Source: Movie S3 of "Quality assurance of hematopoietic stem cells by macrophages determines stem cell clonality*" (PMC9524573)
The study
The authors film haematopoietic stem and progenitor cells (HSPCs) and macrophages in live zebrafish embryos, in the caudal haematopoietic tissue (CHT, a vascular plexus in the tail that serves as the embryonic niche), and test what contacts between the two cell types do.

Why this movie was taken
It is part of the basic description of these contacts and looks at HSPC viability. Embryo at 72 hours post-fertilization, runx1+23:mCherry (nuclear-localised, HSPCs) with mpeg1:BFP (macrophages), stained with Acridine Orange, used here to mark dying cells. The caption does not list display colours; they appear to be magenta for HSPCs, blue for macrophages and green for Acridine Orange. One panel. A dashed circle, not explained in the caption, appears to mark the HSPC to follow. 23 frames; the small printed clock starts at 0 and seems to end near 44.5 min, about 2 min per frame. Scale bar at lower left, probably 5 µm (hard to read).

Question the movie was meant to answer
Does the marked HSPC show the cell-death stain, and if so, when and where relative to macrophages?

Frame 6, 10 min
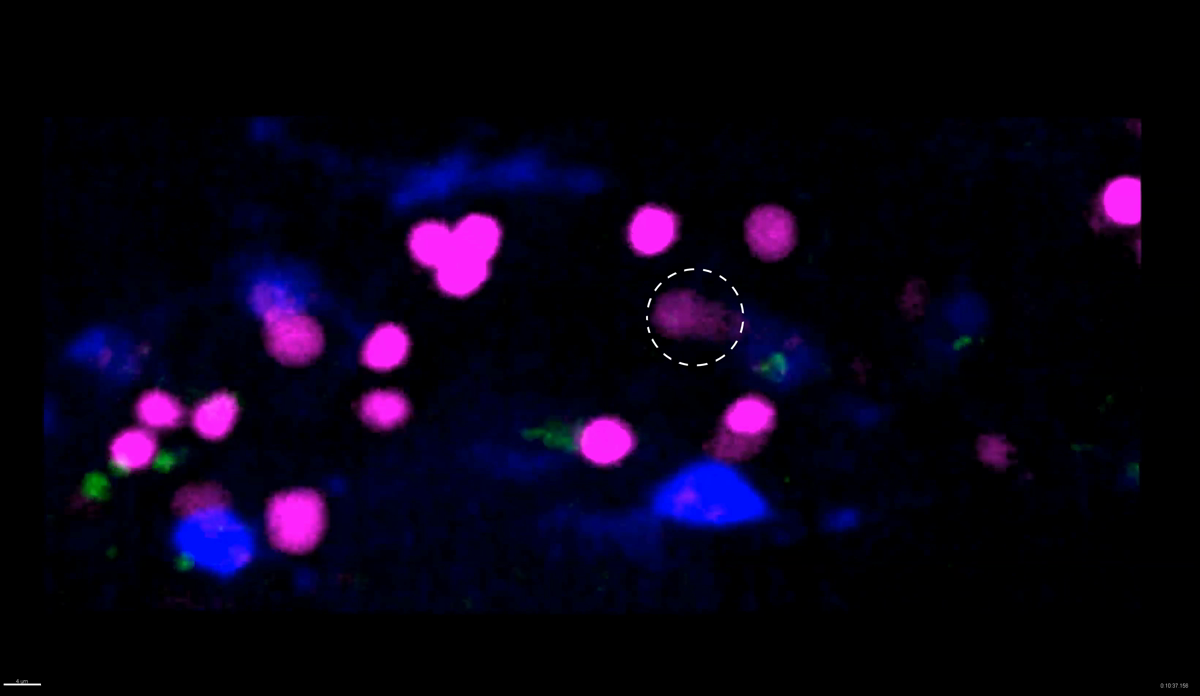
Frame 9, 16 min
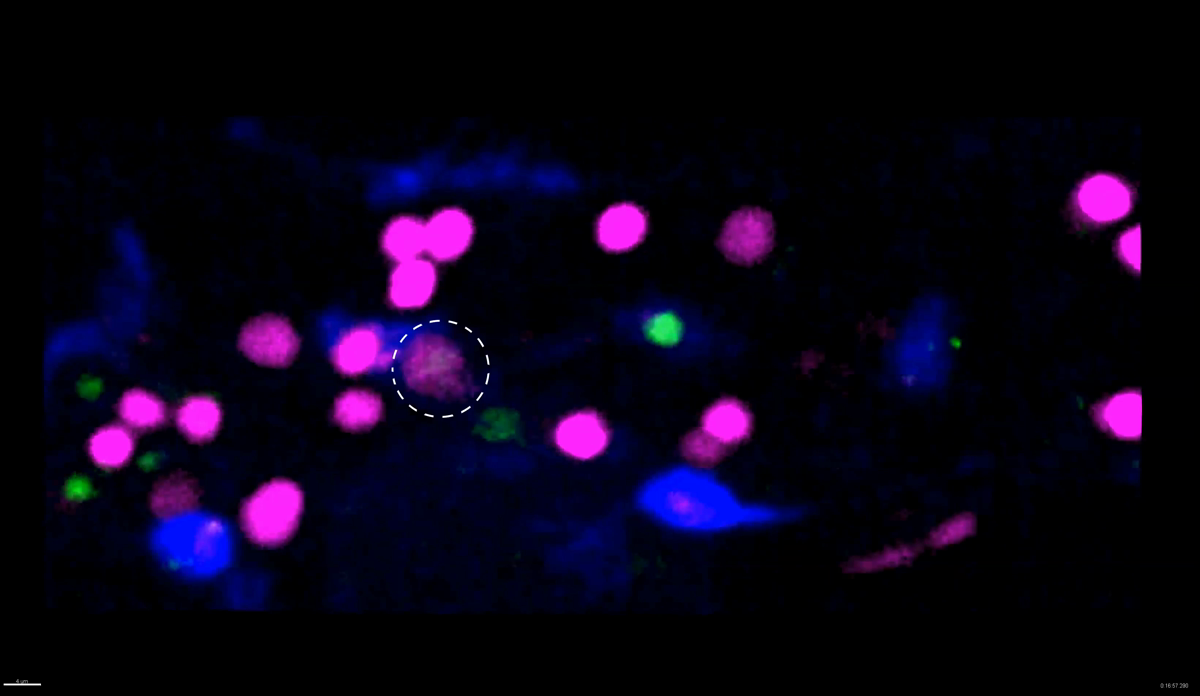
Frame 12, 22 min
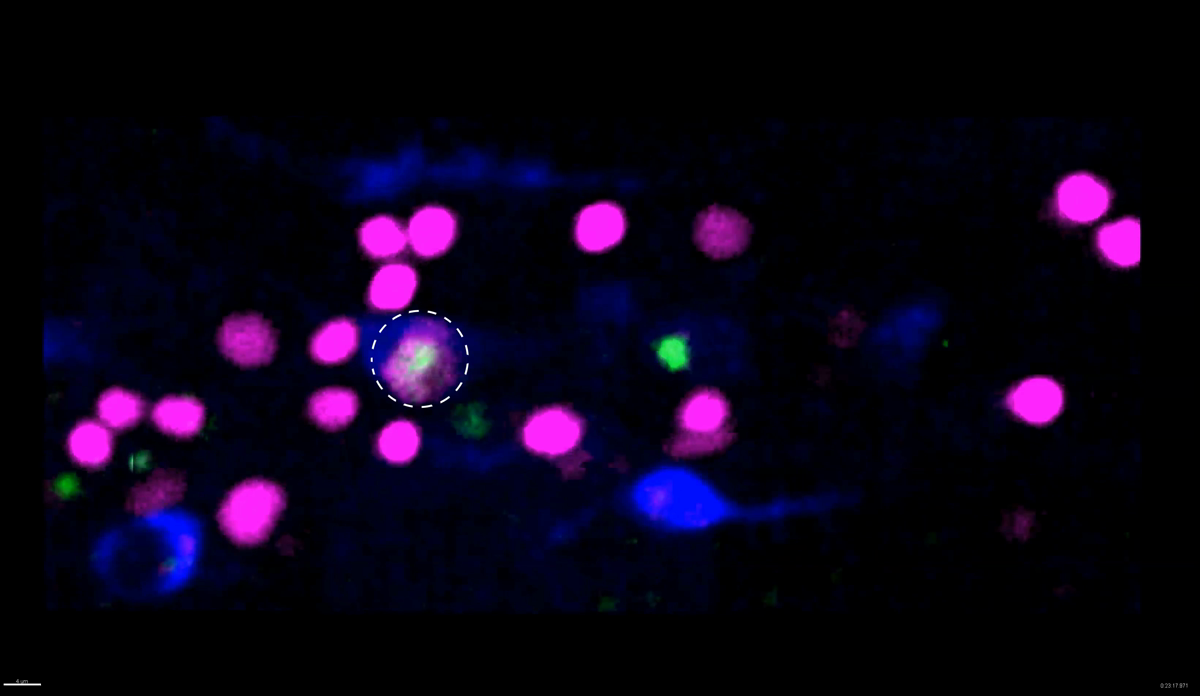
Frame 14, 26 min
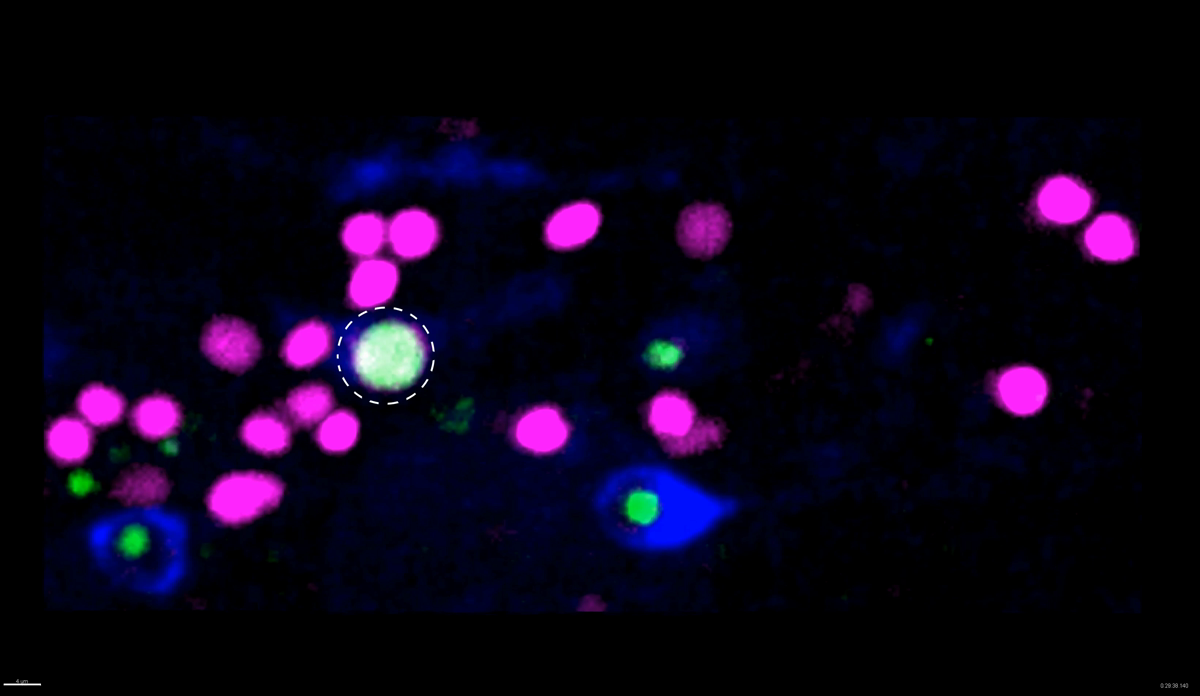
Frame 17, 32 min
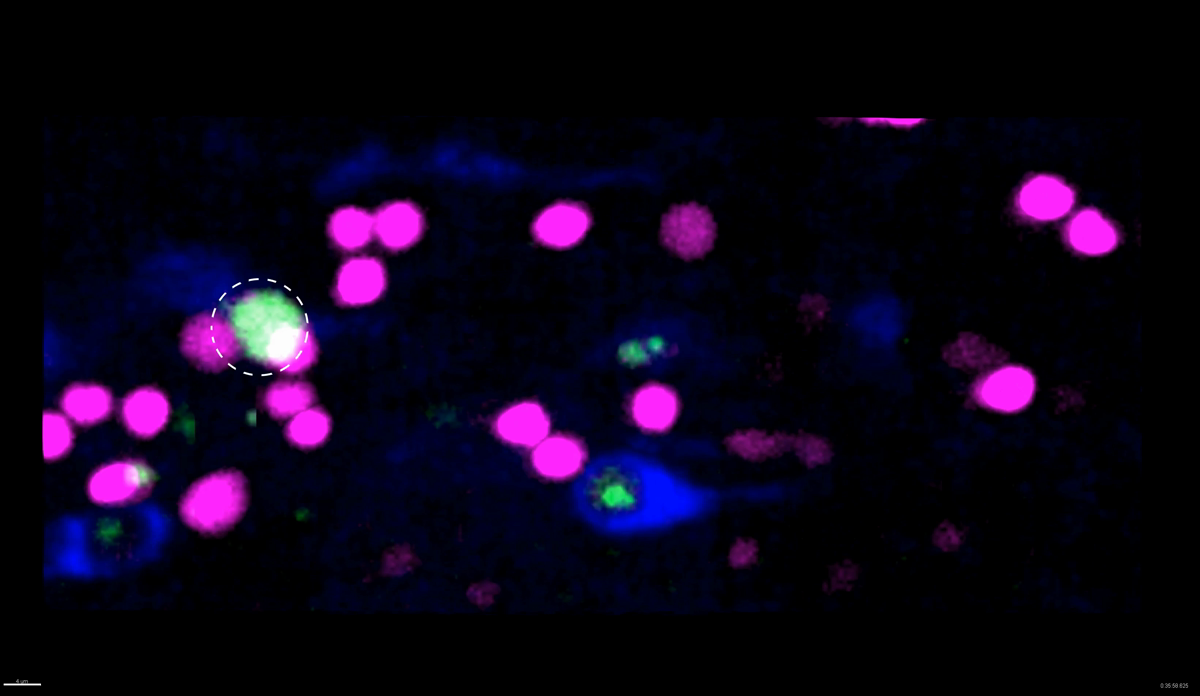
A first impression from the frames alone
Wrapping or a cavity precedes Acridine Orange filling in at least two macrophages, so the stain may report phagosome maturation as much as death. Seen: the second macrophage borders most of the marked HSPC by 20 min, with a bright stained patch at 22 min and full staining by 26 min. The macrophage beside the cluster forms a dark cavity by 20 min and holds stain inside it by 26 min. The large lower macrophage also shows a stained body in a cavity at 26 min, though its preceding stage is less clear. Known: Acridine Orange accumulates in acidic compartments. Inference: a shared delay of a few minutes between enclosure and staining would suit acidification or loss of membrane integrity inside the phagosome. If so, the stain cannot by itself show that the HSPC was dead before uptake.

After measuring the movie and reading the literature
Death stain brightens after wrapping in some cells
In one zebrafish movie a death dye fills the one marked blood stem cell minutes after a macrophage largely surrounds it, and wrapping or a cavity is seen before bright dye in only 2 of 4 events followed; why the dye brightens was not tested.

When a zebrafish macrophage swallows a newborn blood stem cell, the authors use Acridine Orange to ask when that cell dies. The first reader proposed that wrapping, or a cavity, precedes the stain in at least two macrophages, so the stain may report the phagosome as much as death.

The deciding tests are missing. No closure marker, pH reporter, caspase reporter or acidification block exists in these movies, so the cause of brightening is untested. What could be tested was order, and it held in 2 of 4 events, only one an identified stem cell, in one embryo.

In the marked stem cell, clear macrophage signal covers none of the rim at 14.8 min, half at 17.0 and 88% at 21.2; core stain is 20, 24 and 44, then 149 at 23.3 and near maximum at 25.4 min. In the left macrophage a cavity opens between 19.1 and 21.2 min, has no central stain for three frames, and holds a bright body by 29.6 min.

Several measurements go the other way. The lower macrophage shows a faint green patch a frame before any visible cavity; in the upper-right macrophage a stained body grows with no cavity first. Another bright body has little displayed macrophage signal around it. The stem cell itself carries weak stain before the second macrophage covers its rim, above most controls, and its rim cover never reaches 100% and later falls to 25%. Closure is therefore not shown.

The clock also matters: a time point is missing between frames 13 and 14, exactly where two stained bodies appear. Their abruptness and synchrony should not be read as biology.

Compact bodies inside larger cavities suggest condensed nuclei, which suits dye reaching nucleic acid in a failing corpse. Acidification remains possible. A rise in red cannot be assigned.

The paper already reports the order for this cell, and Supp Fig 1 plots about 90% stained among engulfed and about 1% among other stem cells. It also cites Annexin V-YFP, whose figure panel is a single image. I found no acid caveat in the passages read; Figs 2-4 and Supp Figs 2-5 were not opened. Nearest known result: in worms, Acridine Orange preferentially marks engulfed corpses in acidic compartments, and engulfed corpses in non-acidified phagosomes stay unstained (PMC3072968; also). In fly testis phagocytes acidify live progenitors before DNA breaks.

Verdict: bright stain after substantial wrapping is real for the marked cell, and a cavity comes first in one further macrophage. A general enclosure-then-stain rule and a shared delay are not supported. The caution that this stain cannot by itself date death is sound, but is a new case of a known principle. Movies S1 and S2 are not stated to carry the dye and cannot test it.

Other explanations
These overlap and do not sum to one.
1. HSPC killed by uptake, AO then reporting death (authors' reading): about 0.35; fits the order and nucleus-like bodies elsewhere; not separable from acidification with one green channel.
2. HSPC already compromised before the second macrophage wrapped it: about 0.3. FOR: weak stain at f8 above controls; mCherry drawn out as a tail toward the first macrophage at f6-8. AGAINST: core stain stays near a tenth to a fifth of display maximum until wrapping.
3. Shared cause for near-synchronous brightening in three places (light dose, AO photosensitisation, focus): about 0.1. FOR: left and lower bodies both appear over f13-f14. AGAINST: that step contains a missing time point; background and sharpness do not jump there.
4. Pre-stained debris taken up during the missing time point: about 0.25 for lower, 0.15 for left, where a stain-free cavity is seen in three frames first.
5. Projection overlap instead of containment: about 0.15 for the HSPC, since rim cover is incomplete and drops later.
6. Display bleed-through: rejected for the bright phase by unmixing and dim HSPC controls.

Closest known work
NEAREST: PMC3072968 (opened, passages), C. elegans germ line: AO 'preferentially stains engulfed apoptotic cells present in acidic compartments', not corpses in engulfment mutants; dyn-1 loss leaves engulfed corpses in non-acidified, AO-negative phagosomes. Same principle; differs in organism and in starting from apoptotic germ cells, without zebrafish macrophage timing. LEFT AS NEW: only the 2-of-4 timing in one zebrafish movie and applying this caution to the paper's HSPC assay.
PMC9524573 (source, passages): same order for the HSPC, read as apoptosis upon dooming.
PMC10153301 (opened, passages): AO used as a marker of internalised worm corpses, few AO+ in ced-1.
PMC9205596 (opened, passages): fly testis; acidification of live progenitors by phagocytes precedes DNA fragmentation; LysoTracker and TUNEL, hours.
PMC12012832 (opened, passages): follow-up on HSPC dooming; no AO match found.
PMC4922577 (opened, passages): LysoTracker after engulfment in fly ovary.
PMC3656144 and PMC9674339 (opened): no useful AO match.
PMC6613820, PMC10459729: abstract openings only.

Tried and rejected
Global brightness, focus or duplicated-frame explanation: background percentiles and sharpness steady, no duplicate frames. Bleed-through: dim HSPC controls mostly p95 1.7-7.6 in unmixed green, with four higher exceptions. Red shift of AO in acid: integrated red in the marked HSPC doubles (340k at f8 to 678k at f14) and red grains appear in the lower cavity as green falls, but mCherry, overlapping HSPCs and AO red emission cannot be separated, so no claim is made. Synchrony across macrophages as biology: not trusted because a time point is missing. Fine blue texture under stained bodies may be display or compression cross-talk and was not used.

